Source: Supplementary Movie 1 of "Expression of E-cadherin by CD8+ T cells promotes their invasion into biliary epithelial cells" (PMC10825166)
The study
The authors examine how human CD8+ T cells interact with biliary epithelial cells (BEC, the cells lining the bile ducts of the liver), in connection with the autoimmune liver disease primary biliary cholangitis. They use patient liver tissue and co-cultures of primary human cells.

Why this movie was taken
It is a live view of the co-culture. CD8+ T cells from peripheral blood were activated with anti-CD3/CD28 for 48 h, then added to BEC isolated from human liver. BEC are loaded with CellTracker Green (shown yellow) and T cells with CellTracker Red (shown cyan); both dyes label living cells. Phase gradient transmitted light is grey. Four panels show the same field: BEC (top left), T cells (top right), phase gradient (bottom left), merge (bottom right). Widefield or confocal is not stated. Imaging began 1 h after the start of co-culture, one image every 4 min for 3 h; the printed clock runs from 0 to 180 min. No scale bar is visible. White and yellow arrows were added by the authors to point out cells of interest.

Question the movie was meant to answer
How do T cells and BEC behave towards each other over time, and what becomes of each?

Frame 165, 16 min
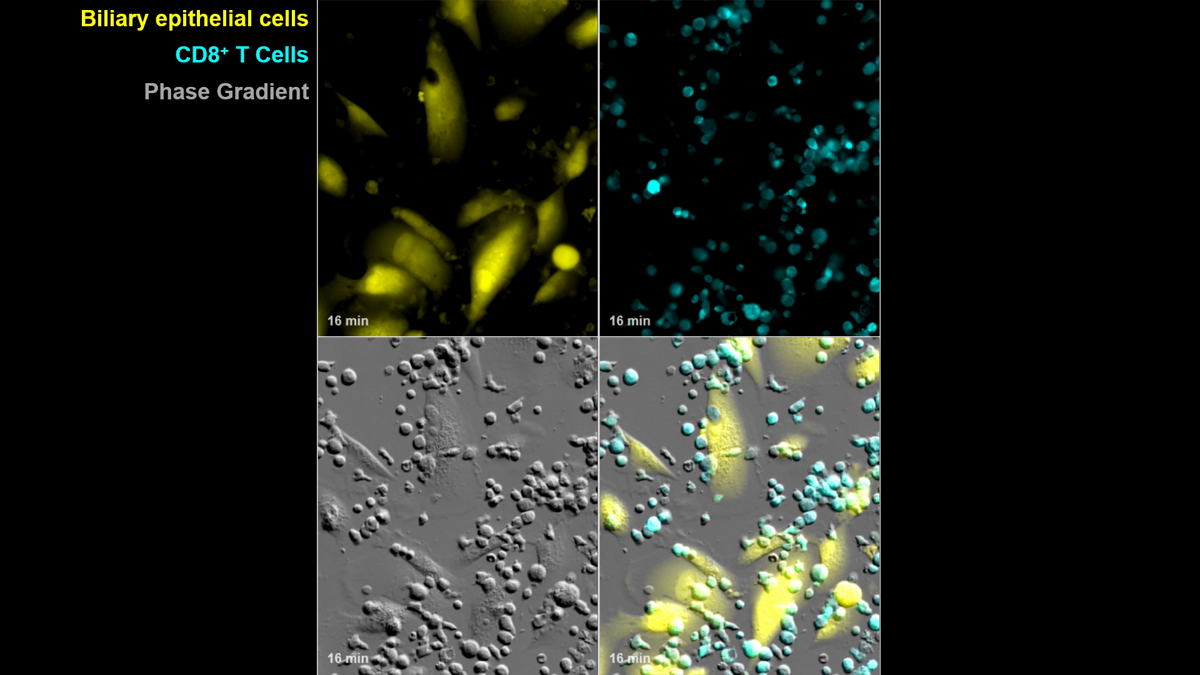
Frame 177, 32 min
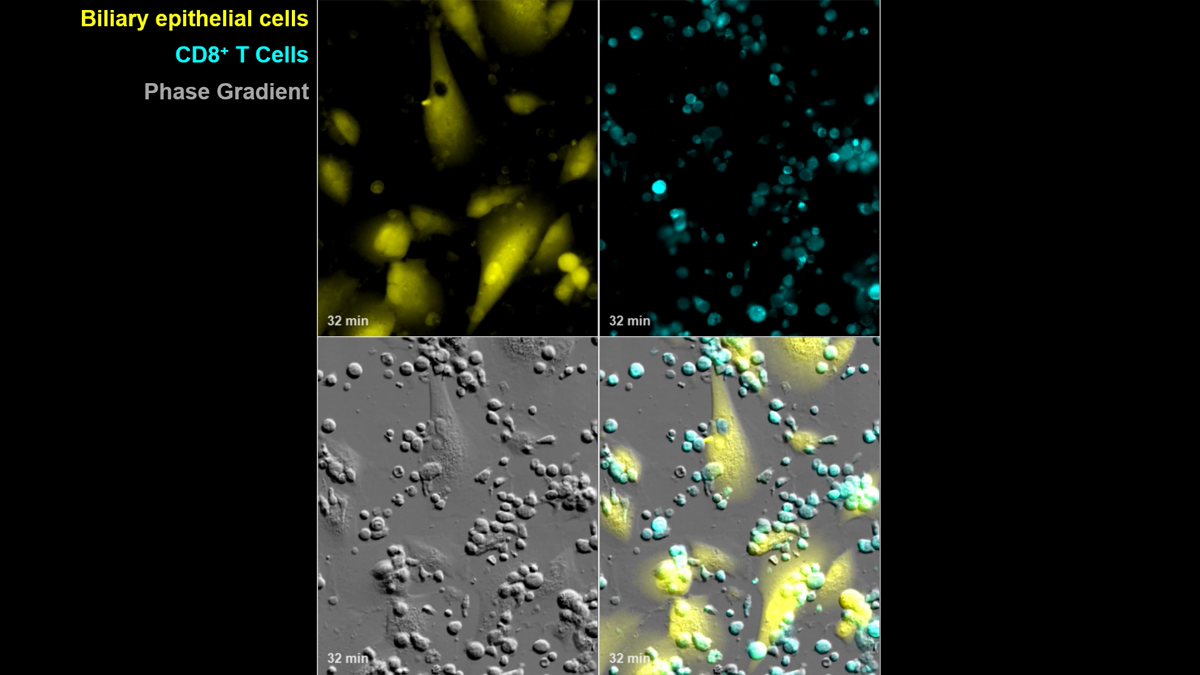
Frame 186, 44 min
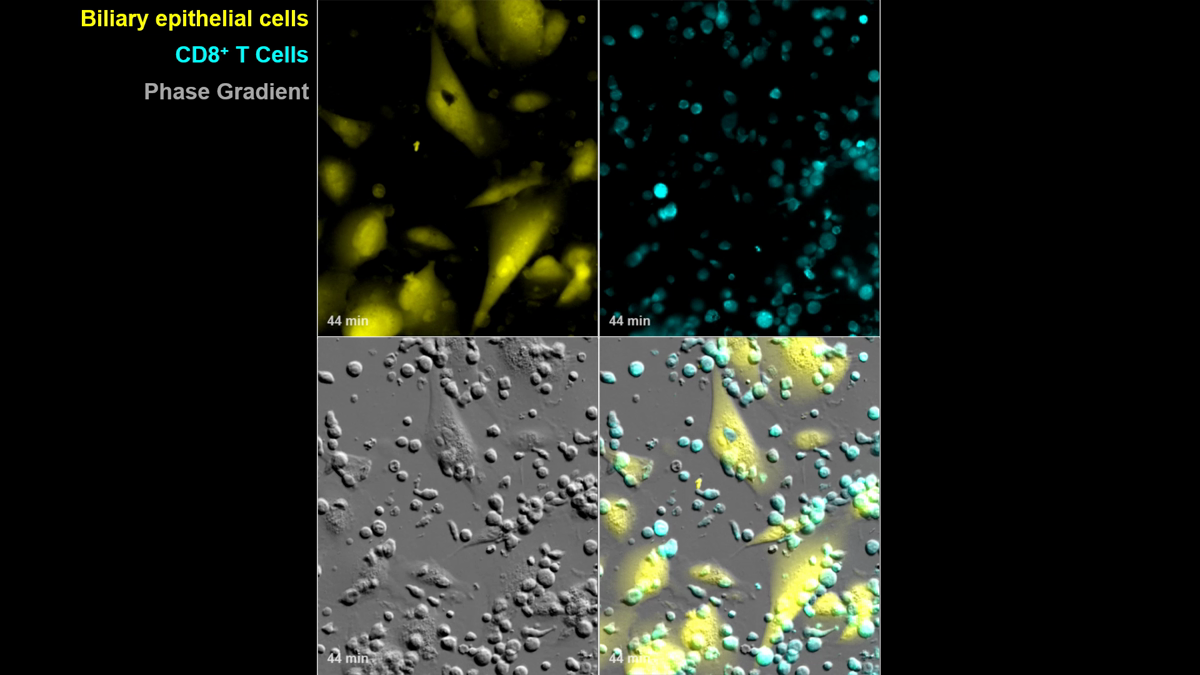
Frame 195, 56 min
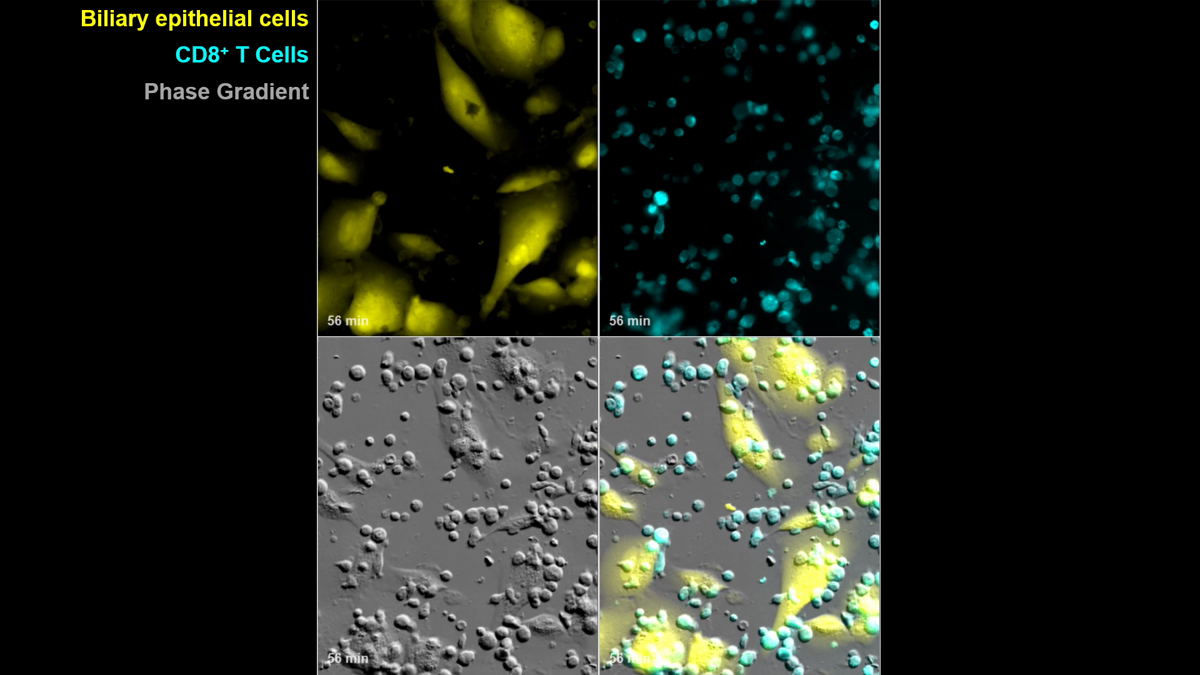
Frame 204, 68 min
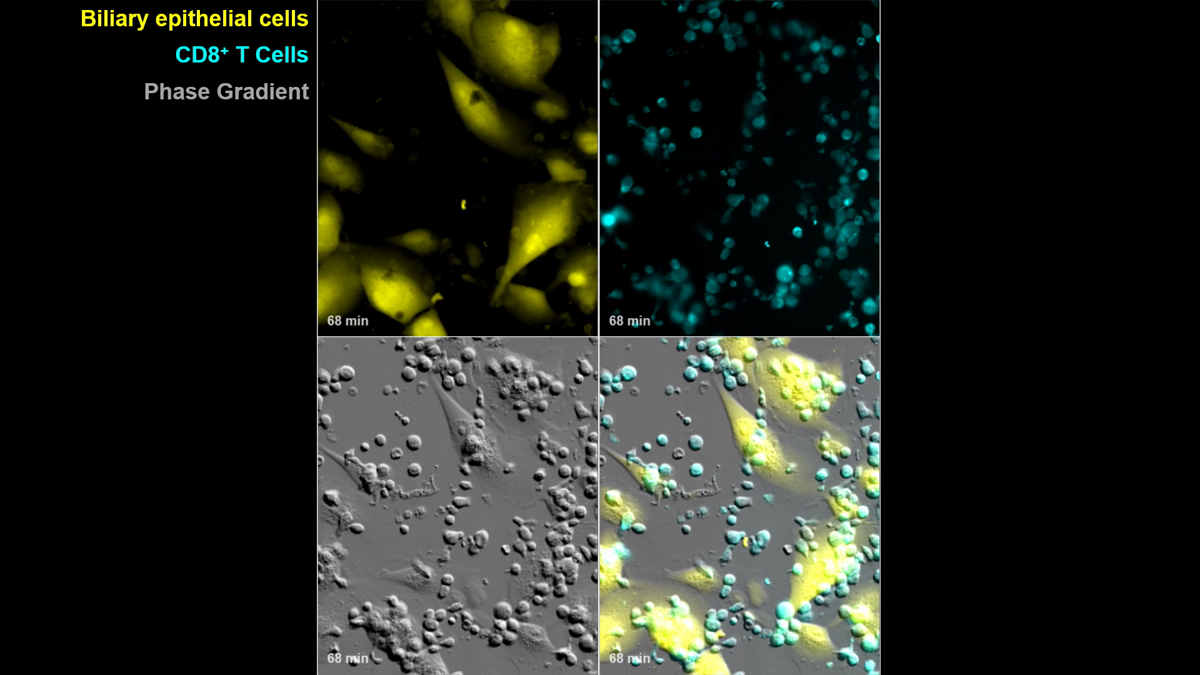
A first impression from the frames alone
A spread, motile BEC carries one T cell for over two and a half hours without visible lysis of the host. Seen: the flank is notched at 12 min, a T-cell-sized gap in CellTracker Green is present at 16 min and is ringed by dyed cytoplasm at 24 min. CellTracker Red fills it, and it travels with the cell body until 180 min through tail release, lamella formation and process retraction. Known: T cells lying on top of BEC do not dim the BEC dye, and live hepatocytes can enclose lymphocytes. Inference: this is a cell-in-cell structure, formed within about 16 min of filming, in which a cytotoxic cell fails to kill its host over the time filmed. A T cell fixed beneath the host is not excluded.

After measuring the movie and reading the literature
Bile-duct cell carries a T cell inside
In one filmed case, a crawling bile-duct cell took in a killer T cell within about 24 minutes of filming and still held a T cell, without visibly bursting, at three hours, as the authors of the paper already report.

The tests that would settle this, optical sections of this cell, a sealing dye and death reporters, do not exist for the movie. What follows rests on one host, one T-cell entry and one live film.

The observation holds. A T cell indents the flank of a motile bile-duct cell at 12 min, and a dark, T-cell-sized gap stands in the host dye from 16 min to 180 min, in every image by eye and in 39 of 42 by segmentation. Host dye surrounds it from 24 min (weakest rim 0.01 of host level at 16 min, 0.50 at 24). The gap contains T-cell dye and travels with the host through tail release, respreading and retraction. Such gaps are rare under other T cells: the dye is dimmed below 0.7 in 38 of 41 detections at the gap but in 15 of 677 elsewhere, and at least three of those are gaps in two other BEC.

Several measurements speak against the simple account. The rim almost vanishes at 132-148 min, and is weak at 60-64 and 84 min. Other T cells press on the thin flank at 140-144 min. Unbroken enclosure of one and the same T cell is therefore likely but not shown. Near-escape is possible; a thin sheet in projection, or a swap of cells, is as good. Overlying T cells also contaminate the red signal in crowded images.

The interpretation is partly supported. Cell-in-cell is the best reading, because fixed sister samples show T cells within keratin and above basal actin, and within a detached BEC, although one reviewer was never persuaded. 'Fails to kill' is untested: I see only no lysis and no dye loss. The host ends contracted, having recovered from a similar contraction at 84 min. Cause and mechanism are not addressed by the film.

The finding is the paper's own. The text reports internalisation within 20 min and T cells 'within viable BEC throughout the 3 h'; Supplementary Fig. 1 shows this very cell at both ends, and the reply to reviewers notes the holes persist while the BEC moves. The nearest outside results are live CD4+ T cells kept in hepatocytes for over 22 h and tumour cells spared by trapping killer cells in vacuoles. In patient tissue, CD8+ cells in BEC instead correlate with BEC apoptosis, a tension the source discusses. Interest as a discovery is low.

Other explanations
1. T cell beneath the BEC or in a deep open invagination: about 12%. For: rim open or thin at 16-20, 60-64 and 132-148 min, single plane, reviewer 2 unconvinced. Against: moves with the host through tail release and retraction; z-stacks and detachment in sister samples.
2. T cell leaves and another enters, at 132-152 min or at 60-64 or 84 min: about 12%, compatible with the main reading of a cell-in-cell structure. For: crowding at the thin flank. Against: a gap of similar size is present in every image.
3. Host vacuole or nucleus: under 2%. The gap is red-filled, and a bright round nucleus-like body lies beside it.
4. Host slowly dying rather than surviving: about 15% for the last images. For: contracted at 172-180 min. Against: recovered from a similar contraction at 84 min, no dye loss.

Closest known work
PMC10825166 (source, opened): nearest; same cell, same movie, same claim. Left as new: only the thin rim at 132-148 min, unproven and n = 1.
PMC7057271 (opened): hepatocytes enclose live CD4+ T cells, kept for over 22 h; differs in host and T-cell type, and reports CD8+ cells are not taken in by hepatocytes.
PMC6991671 (opened): CD8+ emperipolesis in PBC correlates with BEC apoptosis; static sections, opposite outcome for the host.
PMC3824662 (opened): killer cells inside tumour cells; a vacuole traps granzyme B, the host is spared and the inner cell dies; when the vacuole is incomplete the host dies.

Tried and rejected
A first automatic tracker lost the gap after 76 min; repeated from positions read by eye, so the track is not blind. The first control (0 of 346) missed known gaps and was replaced, which lowered its specificity to 15 of 677. Gap solidity and eccentricity are unreliable where the threshold leaks to the host edge; shape change (56-68, 100-108, 120 min) is stated from images only. Splices: only held stills at both ends.

